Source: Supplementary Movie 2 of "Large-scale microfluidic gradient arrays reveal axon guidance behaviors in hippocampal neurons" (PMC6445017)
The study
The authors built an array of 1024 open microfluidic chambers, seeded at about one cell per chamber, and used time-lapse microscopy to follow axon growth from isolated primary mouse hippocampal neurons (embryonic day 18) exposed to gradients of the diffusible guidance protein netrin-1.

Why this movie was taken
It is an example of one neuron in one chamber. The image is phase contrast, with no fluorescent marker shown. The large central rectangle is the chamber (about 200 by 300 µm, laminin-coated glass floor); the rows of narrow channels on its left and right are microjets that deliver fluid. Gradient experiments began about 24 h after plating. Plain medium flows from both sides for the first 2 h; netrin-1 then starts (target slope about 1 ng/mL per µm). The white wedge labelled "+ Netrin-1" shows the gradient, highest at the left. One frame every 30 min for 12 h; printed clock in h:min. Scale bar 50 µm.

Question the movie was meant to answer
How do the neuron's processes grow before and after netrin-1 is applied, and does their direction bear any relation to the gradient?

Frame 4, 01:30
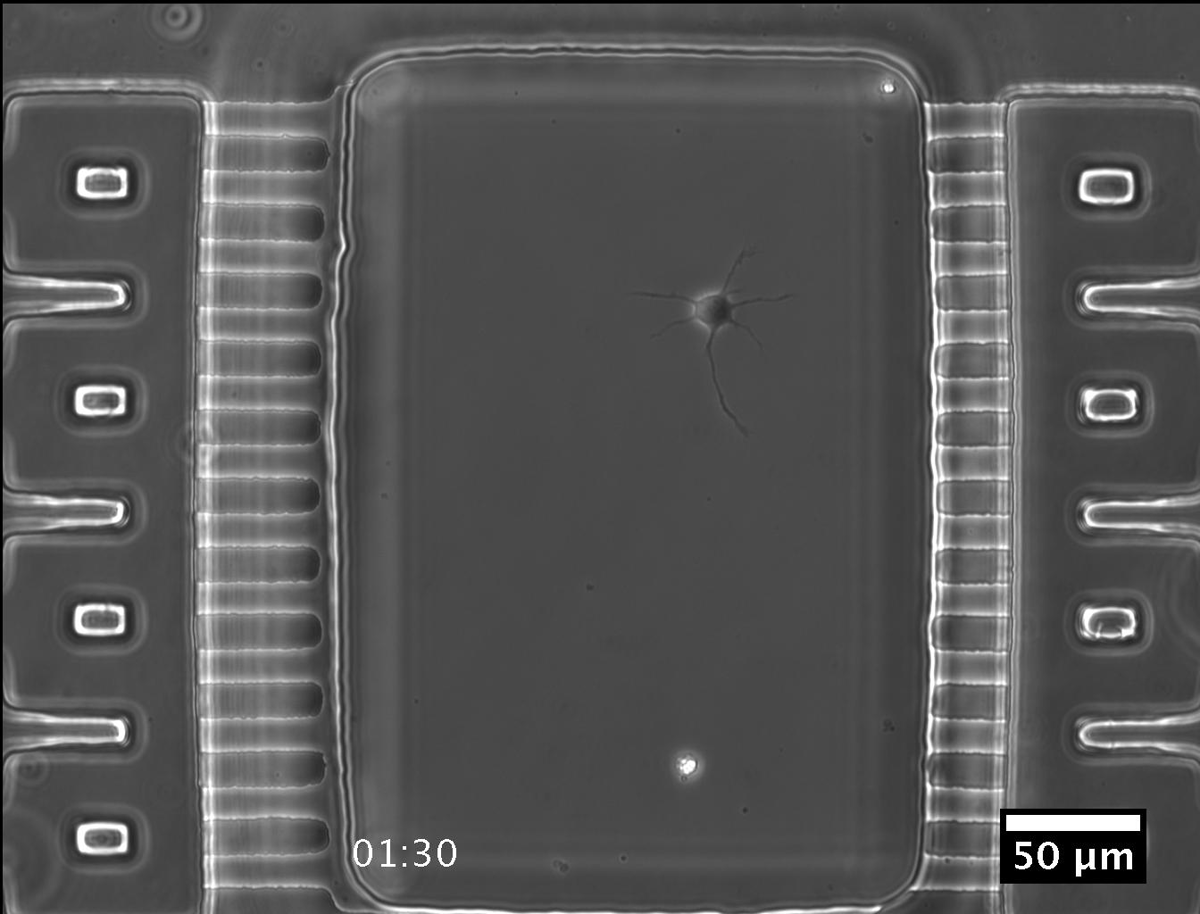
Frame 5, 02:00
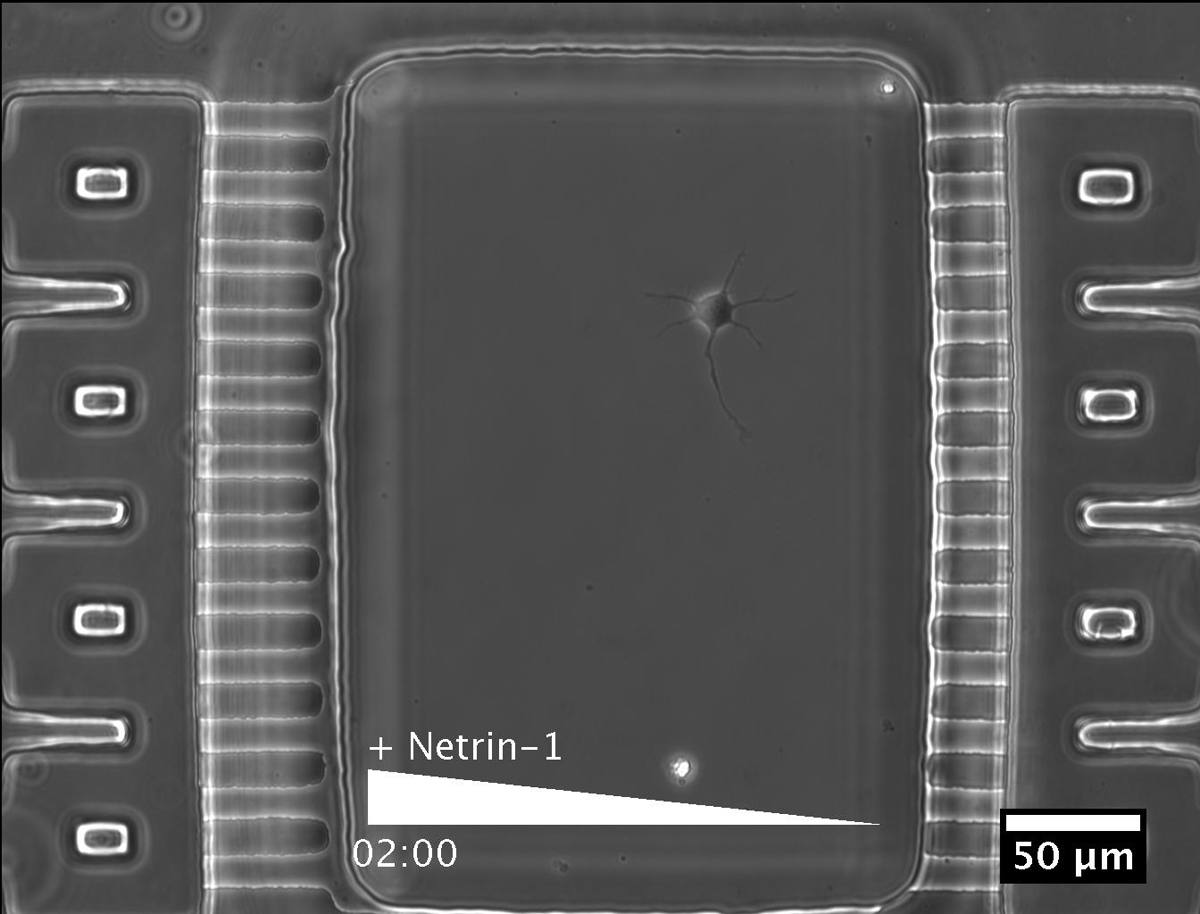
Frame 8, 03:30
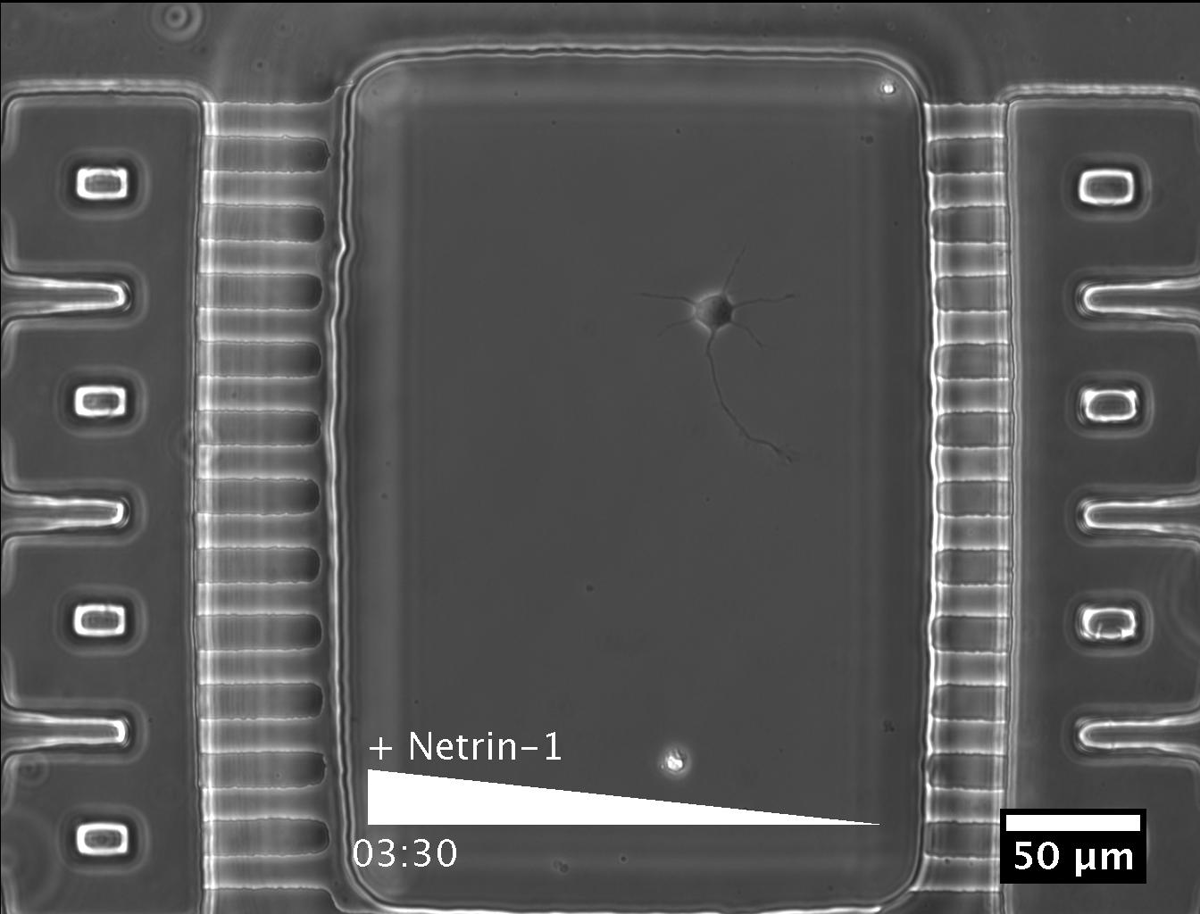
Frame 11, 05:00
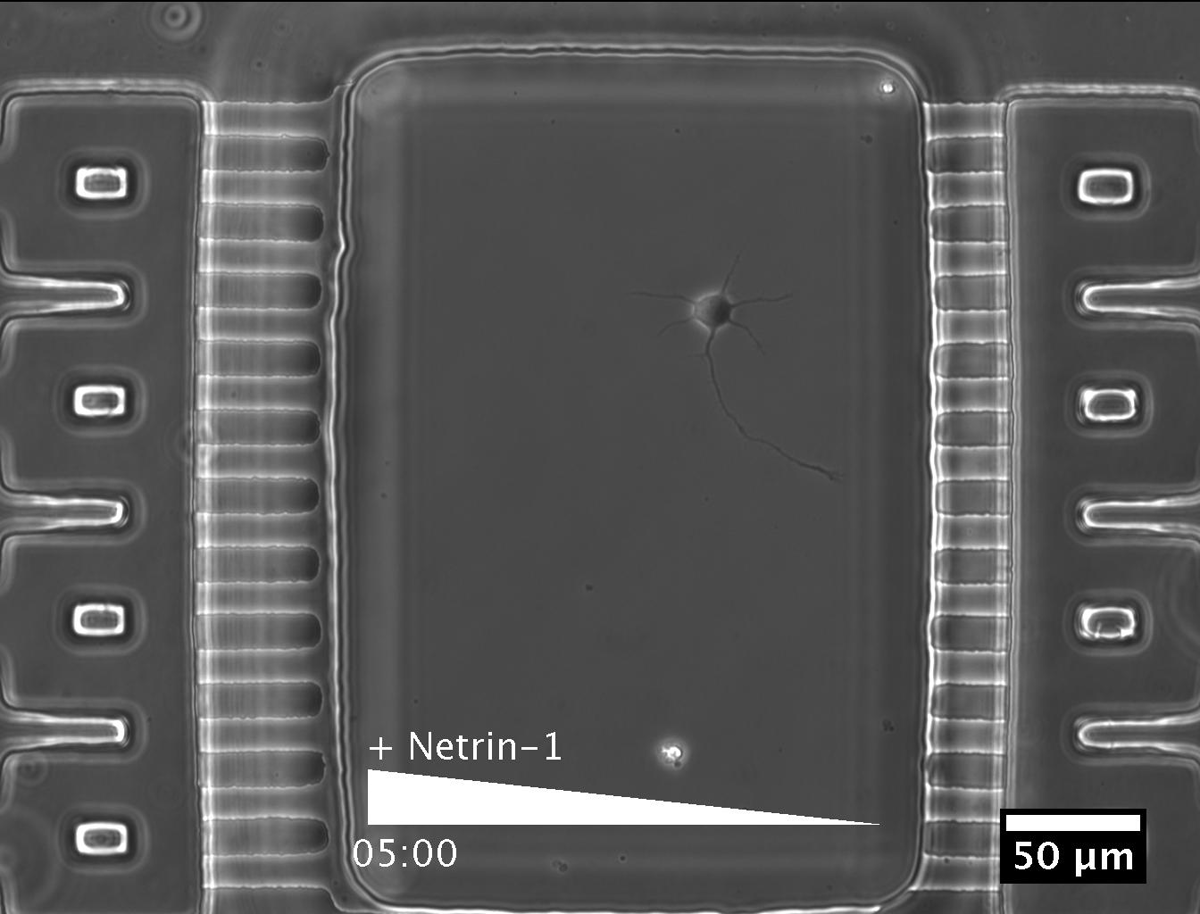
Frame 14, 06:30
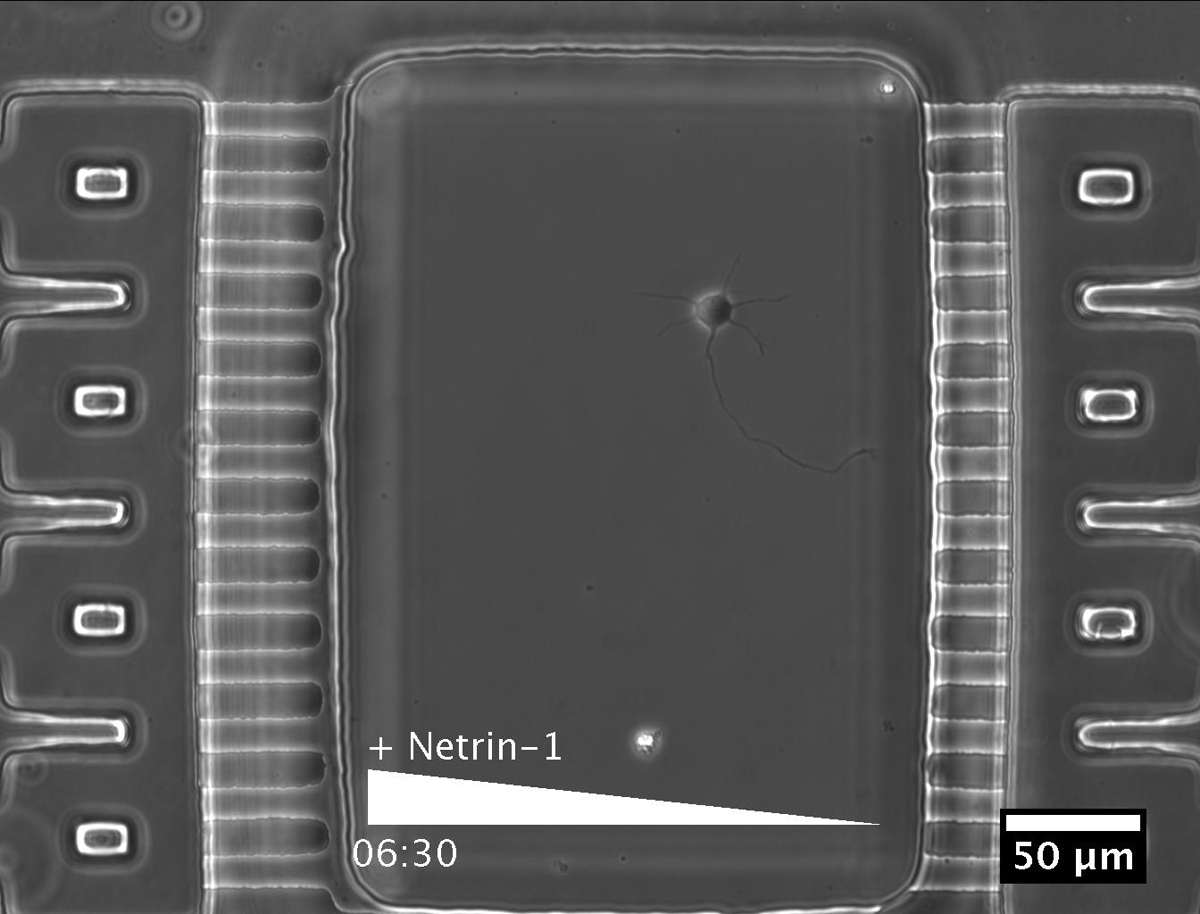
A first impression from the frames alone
The large axon turns share one handedness, before and after netrin-1. Seen: the axon leaves the soma across the gradient, bends about 45° in plain medium, bends about 30° further after onset, then swings about 45° at 05:30. All three rotate the heading the same way, counter-clockwise in the image. Smaller corrections at 03:30 and after 06:00 go the other way. Established: a right-handed turning bias linked to rotating growth-cone filopodia has been reported for cultured hippocampal neurites. Viewed from below without flipping, it would look left-handed, as here; the image orientation is not stated. Inference: intrinsic handed turning could explain the baseline bend, the post-onset bend and the second turn, which a one-axis gradient explains poorly. The apparent repulsion could be partly chirality.

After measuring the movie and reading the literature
Same-way axon bends: handedness not shown
One nerve fibre bends the same way three times as it grows, but it also bends back by comparable amounts, and one fibre plus a few in two sister movies are too little evidence to show a built-in handedness.

Not testable here, and needed for the claim: image orientation, axons without netrin, a reversed gradient, and myosin V block. What follows is one axon, plus six processes from two sister neurons.

The axon leaves the cell body almost straight down, across the future gradient, and ends running straight right, down the gradient and into the wall. The first reader saw three bends rotating counter-clockwise, one before netrin-1, and proposed intrinsic handed turning.

The bends are real: 3 of 3 named ones are counter-clockwise. The stage is steady to under a pixel through frame 15, and the fixed shaft keeps their shape. Its heading goes from about -78 to -50 degrees in plain medium, to -18 just after onset, back to -35, up to +38 at 05:30, and back to 0. The first bend is 25-30 degrees, or about 40 from the soma exit. The larger error concerns the opposite turns. The last is 24 degrees at the tip and 37 along the shaft, comparable with the first two bends. Among tip steps of at least 15 degrees, 3 of 5 are counter-clockwise.

Tip-step and swing tests give p about 0.5. The axon nonetheless nets +72 to +108 degrees in every setting tried. One sampling gave p = 0.03; repeated over many samplings with the end included, median p is 0.16 and 7% fall below 0.05.

The sister movies show no significant handedness, but are a weak test. Six processes give 29 counter-clockwise and 19 clockwise steps, mean +1.4 +/- 2.2 degrees; an earlier count gave 24 and 19, mean -0.3.

At 01:00 the process carried two arms pointing clockwise, gone by 01:30. Selection among filopodia is an inference from this, not a measured mechanism.

Geometry confounds the rest. For an axon heading down and right, counter-clockwise is also away from netrin and toward the wall. The final heading of 0 fits down-gradient alignment (inference). Netrin alone fails too: bend 1 precedes it, bend 3 overshoots, and this cell's bin averages attraction (Fig. 9c). Irregular steering, perhaps with late repulsion, is the best account.

The paper signs turns only relative to the gradient, so its near-zero controls cannot exclude chirality. A clockwise bias of hippocampal neurites is already published (PMC5736583). This axon is counter-clockwise as displayed, so matching needs a mirrored view, and image flipping is not stated. Left/right re-scoring of the authors' 406 netrin and 212 control axons would settle it. This movie does not.

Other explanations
1. Intrinsic chiral turning as a real contributor here, about 12%. For: same sign of bend before and after netrin; net CCW in every setting; a published hippocampal neurite bias; weak CCW lean in a check. Against: reversals of comparable size; median p = 0.16 for this axon; no significant sister trace; Movie 3's side loop nets CW. The published bias is clockwise, this axon is net counter-clockwise as displayed, so it fits only if the image is mirrored or seen from below. The microscope was inverted; image flipping is not stated.

2. Netrin repulsion alone, about 10%. For: low-netrin growth cones are repelled on average (Figs 7-8); final heading about 0. Against: bend 1 precedes netrin, bend 3 overshoots, and the matching angle/concentration bin averages attraction.

3. Wall or flow as main cause of bend 3 and its correction, about 8%. Bend 3's vertex is about 30 µm from the wall (pixel estimate). The authors model shear below their turning threshold over 90% of the surface, which argues against flow; wall sensing is untested.

4. Image artefact: excluded for frames 3-13 (sub-pixel drift; bends persist in the fixed shaft).

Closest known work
Nearest opened: PMC5736583. Hippocampal re-aggregate neurites on a flat surface show a clockwise curvature bias (P < 0.0001 over pixels), linked to right-screw filopodial rotation, with myosin V in its model. Same: signed bending of hippocampal neurites in 2D. Different: many neurites, no gradient, opposite sign to this image as displayed. Nothing is left as new here beyond the untested idea that such a bias could enter gradient assays.

Tamada 2010 (J Cell Biol) and Heacock & Agranoff 1977 (Science): seen only as citations in PMC5736583; PMC2819689, tried from memory as a possible id for Tamada, was not available.

PMC6445017 (source, opened): away-turning and changing turn direction (28.5% of long axons), no left/right scoring.

PMC3765352: search listing only, not opened.

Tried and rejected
Drift or splice as cause of the bends (rejected). The p = 0.03 from a check as evidence of handedness (depends on sampling; median p = 0.16 when repeated). The a check sister-movie counts (superseded by a check after a routing spur was removed and ends included; both reported). Hand-scoring Fig. S7 (too tangled). Authors' control angles as a chirality test (gradient-relative sign). Image orientation from text (flip not stated). Steady branch choice as an established mechanism (only fork loss at 01:00-01:30 is seen).

